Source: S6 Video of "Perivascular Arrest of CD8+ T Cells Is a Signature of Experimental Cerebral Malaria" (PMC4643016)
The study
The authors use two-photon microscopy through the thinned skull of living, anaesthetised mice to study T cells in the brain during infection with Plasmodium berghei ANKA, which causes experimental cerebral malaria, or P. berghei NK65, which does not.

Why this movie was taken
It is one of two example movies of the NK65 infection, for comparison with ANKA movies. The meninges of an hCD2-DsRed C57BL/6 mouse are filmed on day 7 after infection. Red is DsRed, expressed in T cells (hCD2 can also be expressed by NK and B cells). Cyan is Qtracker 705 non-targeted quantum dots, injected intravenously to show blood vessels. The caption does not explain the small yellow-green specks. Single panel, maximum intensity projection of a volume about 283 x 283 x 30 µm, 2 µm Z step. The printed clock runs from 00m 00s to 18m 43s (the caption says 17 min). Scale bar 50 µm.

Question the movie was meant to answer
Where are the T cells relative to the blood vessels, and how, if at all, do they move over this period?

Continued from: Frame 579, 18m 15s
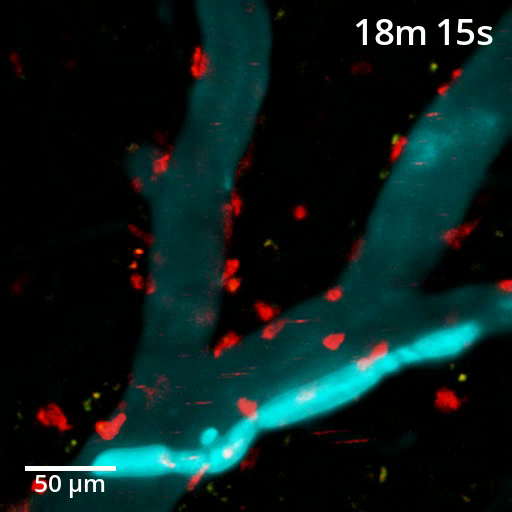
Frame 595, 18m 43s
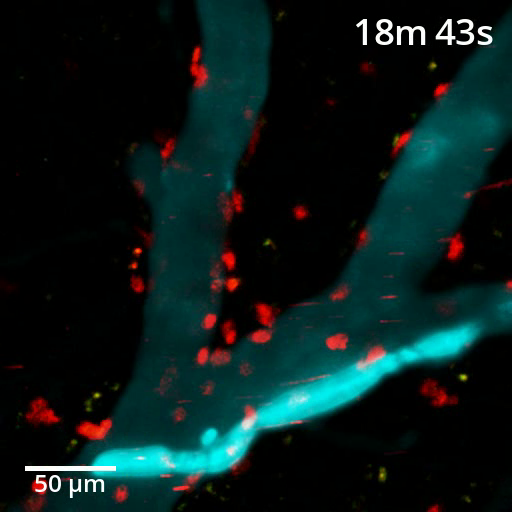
A burst of DsRed+ outlines appears where the left branch joins the trunk, probably blood-borne T cells passing along the wall, as crawling continues. Two round DsRed+ bodies beside the trunk's left edge last one volume. In the final volume, a train of outlines runs about 50 µm from the branch's inner wall past the crotch into the trunk, bright at the branch end and fainter farther on. One or more rolling cells imaged at successive depths fit best, although some outlines near the crotch may be crawlers; one volume cannot show their direction, and none follows to test for arrest.

The left-edge trunk cell crawls about 9 µm out beyond the border and its tissue neighbour about 7 µm the same way. On the right branch, the cell whose front overlapped the vessel compacts just outside and shifts about 7 µm along the wall, favouring surface crawling over entry.

The solitary tissue cell stays put and quantum dots remain confined. Overall, T cells concentrate around the vessels and crawl in mixed directions, while others pass, roll or pause; none proves extravasation.

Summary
Blood flows through meningeal venule-like vessels that T cells use in two ways. Some DsRed+ cells pass in blood, seen as short streaks, or probably roll along the wall, leaving one-volume files of outlines (4m44s, 10m55s, 13m45s, 15m52s, 18m43s). If each outline is one optical plane, these move at roughly 6-17 µm/s, in the range reported for T-cell rolling (PMC5387098). Arrest was occasionally suggested, notably around 11m09s, but some captured cells soon vanished. Most other T cells crawl, changing shape and direction. About half of tracked cells exceed 6 µm/min averaged over a minute and the faster ones reach 12-15, with quicker short bursts; a minority hold still.

Tissue T cells were also motile: one travelled from the right branch's wall to the left branch between about 3m and 6m25s. Others crossed vessel borders both ways. Between about 13m30s and 15m24s one T cell crept from the right branch's outer wall across it to the inner wall, dim on the way and bright on arrival, so cells probably pass beneath vessels. Whole cells over the wide vessels became scarce by about 7m and returned later. Contacts were mostly brief. Quantum dots did not visibly leak.

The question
This movie answers partly. T cells lie mostly along vessel margins, with others overlapping the lumen and fewer in tissue, throughout (compare 00m00s, 11m23s and 18m43s). Many crawl in mixed directions; some hold position, and others transit quickly in or along the vessels. The sequences around 4m02s-6m25s show tissue crawling clearly, and those at 4m44s and 15m52s suggest rolling. The movie does not settle which side of the wall most cells occupy: the projection collapses 30 µm of depth, less than the width of the wide vessels. Extravasation was suggested around 3m06s, 10m13s and 17m47s but never proven, and the last of these cells had been outside the vessel two minutes earlier. One movie cannot show how NK65 differs from ANKA. Tracked the same way, about 70% of cells here exceed 4 µm/min, as in the second NK65 movie, against about 30% in one ANKA movie; that fits more arrest with ANKA but is only three recordings.

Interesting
1. A rounded, dye-filled stub on the lower side of the narrow vessel stays equally bright for 13m30s. It then loses quantum-dot signal from 13m45s with a half-time near 70 s, to about a third by 18m43s, starting as a DsRed streak crosses its neck. The narrow vessel itself keeps its width, beading and brightness, so focus drift is unlikely. Washout of stagnant plasma by resumed flow, or closure, could explain it; the change is clear, the cause a guess. Test with faster imaging of red-cell flow and mural-cell labels.

2. The solitary tissue T cell stays within 3 µm for nearly 19 minutes while others crawl, and a cell on the left branch's wall beside the crotch is just as still. They may be held by antigen-presenting cells, or be resident or unhealthy. The wall cell also carries some of the yellow-green signal of the specks, so it could be an autofluorescent phagocyte. Immobility is clear, its cause a guess. Test with T-cell, antigen-presenting-cell and calcium reporters, and MHC or integrin blockade.

3. DsRed+ area over the wide vessels falls about fourfold between the first minute and 7-8m, then recovers by about 18m, while still cells and specks keep their brightness. Crawlers may cross in waves, for instance as cells over the trunk moved on past the narrow vessel, or supply from blood may vary; a single field makes confidence modest. The left crotch itself changes little, about 4-7 cells throughout. Test by counting cells in 3D across many vessels over longer periods.

